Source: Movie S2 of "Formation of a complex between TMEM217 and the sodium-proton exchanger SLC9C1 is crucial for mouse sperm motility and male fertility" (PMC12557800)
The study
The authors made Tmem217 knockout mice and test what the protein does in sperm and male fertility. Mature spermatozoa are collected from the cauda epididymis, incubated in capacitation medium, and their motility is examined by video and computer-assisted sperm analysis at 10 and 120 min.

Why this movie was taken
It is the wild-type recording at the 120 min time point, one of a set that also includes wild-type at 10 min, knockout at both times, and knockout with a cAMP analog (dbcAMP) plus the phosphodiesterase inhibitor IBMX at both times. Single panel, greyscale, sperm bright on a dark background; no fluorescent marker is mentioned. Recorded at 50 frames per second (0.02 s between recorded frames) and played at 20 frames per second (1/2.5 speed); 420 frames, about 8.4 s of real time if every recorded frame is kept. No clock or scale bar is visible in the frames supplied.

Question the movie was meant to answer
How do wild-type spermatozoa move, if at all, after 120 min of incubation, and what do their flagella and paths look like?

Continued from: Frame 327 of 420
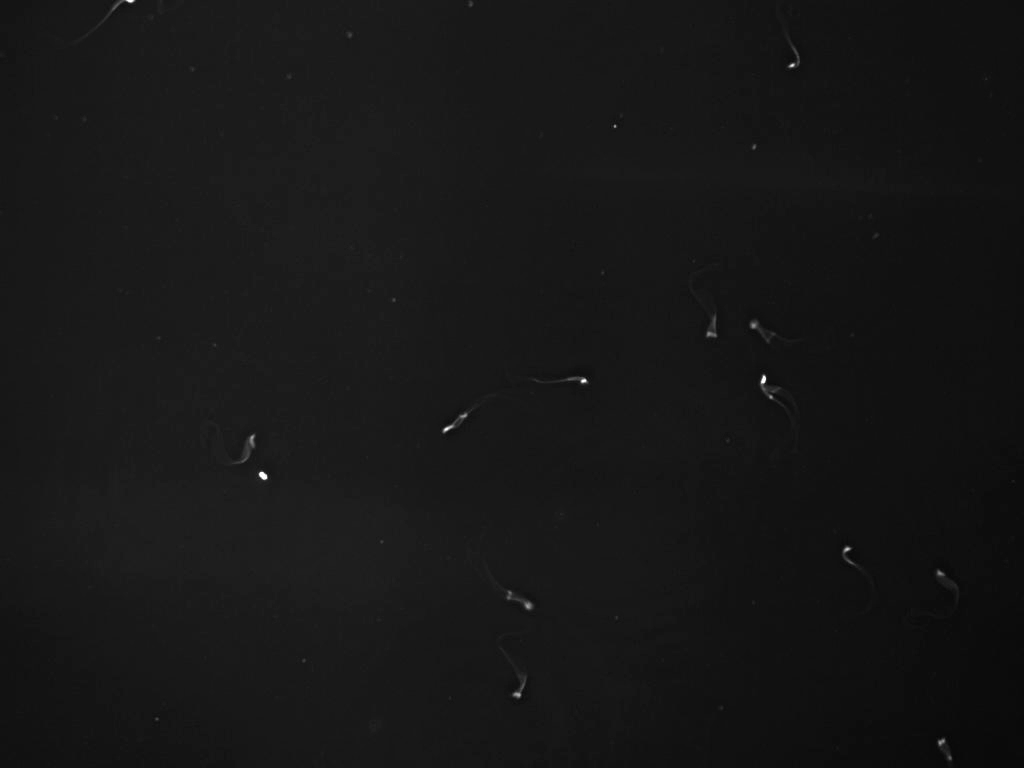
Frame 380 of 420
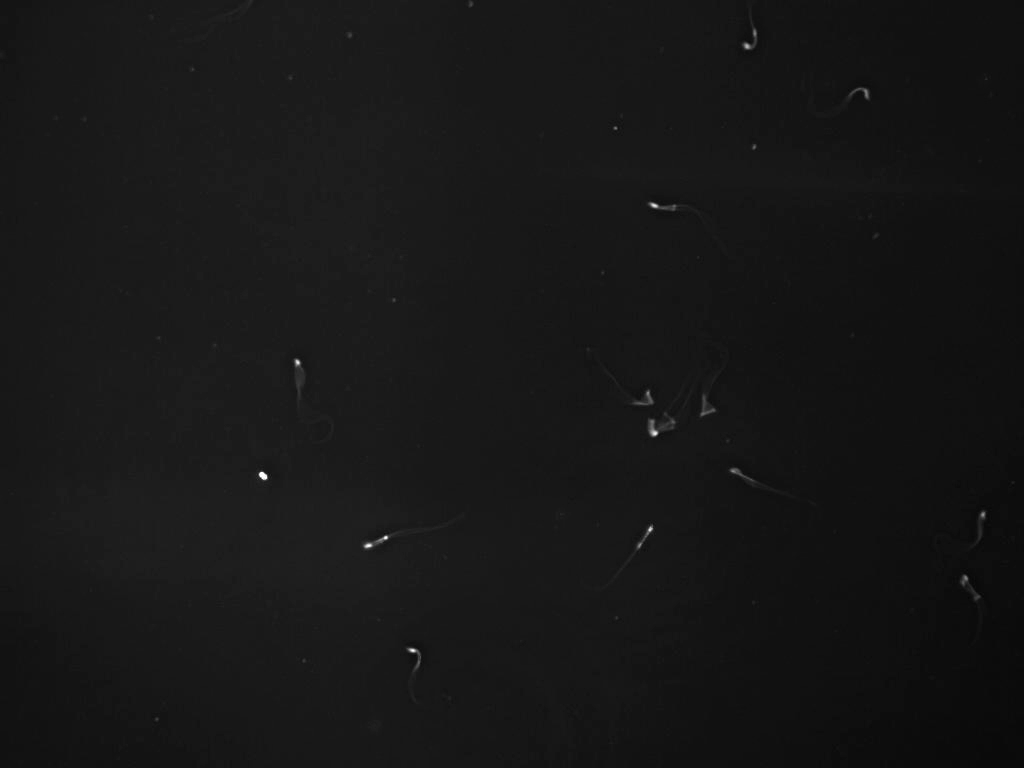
The wild-type sperm still turn strong beats into travel, several moving more than a visible body length in 1.06 s, and sustained steering can itself reverse. The cell that made the wide anticlockwise arc keeps turning that way for about 0.4 s, then curves clockwise. Changed axonemal bias or cell roll could explain this. The two lower neighbours separate, one veering anticlockwise overall, the other clockwise through more than 90°.

The probable pair right of centre turns anticlockwise by more than 90° and crosses a third cell; their heads separate afterwards, so that contact was temporary. The pair again appears to have two tails. By contrast, the arcing cell's midpiece doubles and closes again on one tail, so fast-stroke blur remains a good explanation there.

The sperm by the immobile particle swings clockwise, then anticlockwise, and swims away. Reorientation and travel are therefore successive phases of one cell, consistent with switching into and out of hyperactivated-like bending, although calcium and cAMP are unmeasured.

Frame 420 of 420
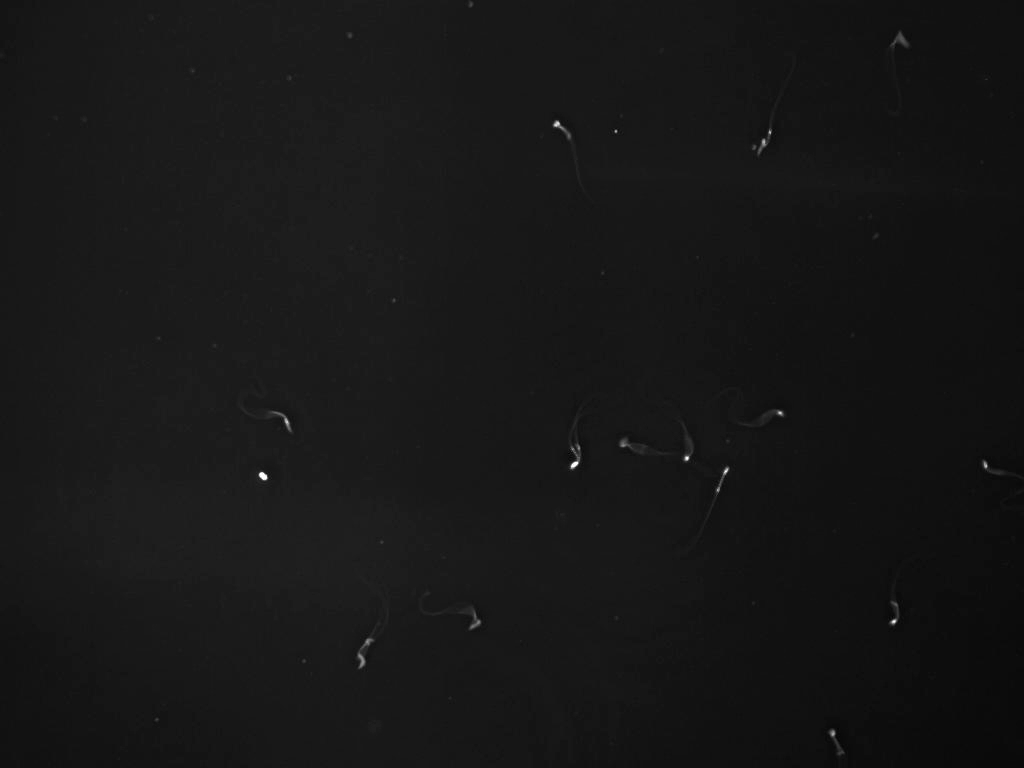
The wild-type sperm are still swimming vigorously as the recording ends, with no sign of running down: over this 0.8 s several gain about a visible body length, so their axonemes remain supplied with ATP. The sperm by the immobile particle rotates anticlockwise through more than 180°, via a deep neck hook, and ends facing back toward it, so its "swimming away" was brief. The top-right cell also folds and straightens for less gain, as hyperactivated cells do.

Others steer while travelling. The two lower-left cells pass close together without sticking: the deeper-bending one turns clockwise by more than 90°, while the former circler swings anticlockwise and then partly back, so its steering now alternates instead of holding one side. The probable pair, still showing two tails, parts from its neighbours and turns anticlockwise.

At 120 min, then, these cells combine sustained propulsion with deep, often asymmetric bending on curved paths. That fits intact pH, cAMP and calcium signalling, though none is measured; TMEM217's role can be judged only against the knockout.

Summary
Wild-type mouse sperm swim by ATP-powered dynein sliding in the flagellum. From other work, bicarbonate- and calcium-activated adenylyl cyclase makes cAMP that speeds the beat, while alkalinisation and CatSper calcium entry favour deep, asymmetric hyperactivated bends; SLC9C1 is tied to the pH and cAMP steps. By 1.1 s most cells had moved about one visible cell length in different directions while particles stayed put, so this was swimming and not drift. Two tempos appeared: about 9-13 beats per second in several cells, and about 5 per second, with very deep bends, in the topmost cell for much of the first 3.8 s. Cells alternated travel with folding and turning; one stalled by an immobile particle near 4.7 s, freed itself by about 5.5 s, and later reoriented repeatedly. Another circled clockwise through more than a full turn in the first 3 s, flipped as it touched a neighbour, then circled anticlockwise for more than one and a half turns until about 6.9 s. Not every unit was one cell: the brightest was probably three or more sperm joined at the head, and another was a pair. Several cells still gained about a body length in the last 0.8 s, with no sign of running down.

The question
The movie answers most of it clearly. After 120 min wild-type sperm are vigorously motile: frames 1-54 and 380-420 show sustained travel, typically a little over one visible body length per second. Their flagella make deep bends, often folded near the head, alternating with straighter shapes (frames 155-188). Paths are mostly curved, from full circles (frames 1-340) to zigzags and straighter stretches (frames 200-258, 274-327). The answer is partial on hyperactivation: bending fits it, but faint distal tails, exposure blur, unseen rolling and no scale bar prevent a firm classification or absolute speeds. In the companion movies, wild-type sperm at 10 min swim somewhat faster and straighter, knockout sperm at 120 min hardly move, and knockout sperm at 120 min with dbcAMP and IBMX swim again. That fits a cAMP shortage without TMEM217, though one field per condition is only illustrative and none reports cAMP.

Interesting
1. The brightest object is probably at least three cells joined at the head: three tails are separable near 4.8 and 5.1 s, and it scatters two to three times the light of single cells nearby. In other work a joined trio progressed faster than single mouse sperm (PMC4354980). Multi-tailed groups also appear at 10 min, so they need not come from capacitation. I am confident of a group, less so of its number, and not of any benefit. Test with nuclear staining and speed comparison against single cells.

2. The neck usually hooks away from the turn: in most strongly bent, turning stretches the head cocks one way while the path curves the other (4.0-5.1 s). Opposite bending farther along the flagellum probably steers. I am moderately confident of the pattern, not its cause. Test with high-speed three-dimensional tracing of whole flagella.

3. The circling cell reversed within about 0.25 s near 3.1 s, and another sperm's hook and turn switched sides together near 4.6 s. A roll about the long axis predicts both, as seen in other mouse sperm (PMC4354980), so changes of steering need not mean changes in calcium or pH. The reversals are well supported; the cause is probable, since the circler also touched a neighbour. Test by resolving which cheek of the head faces up, with calcium imaging.

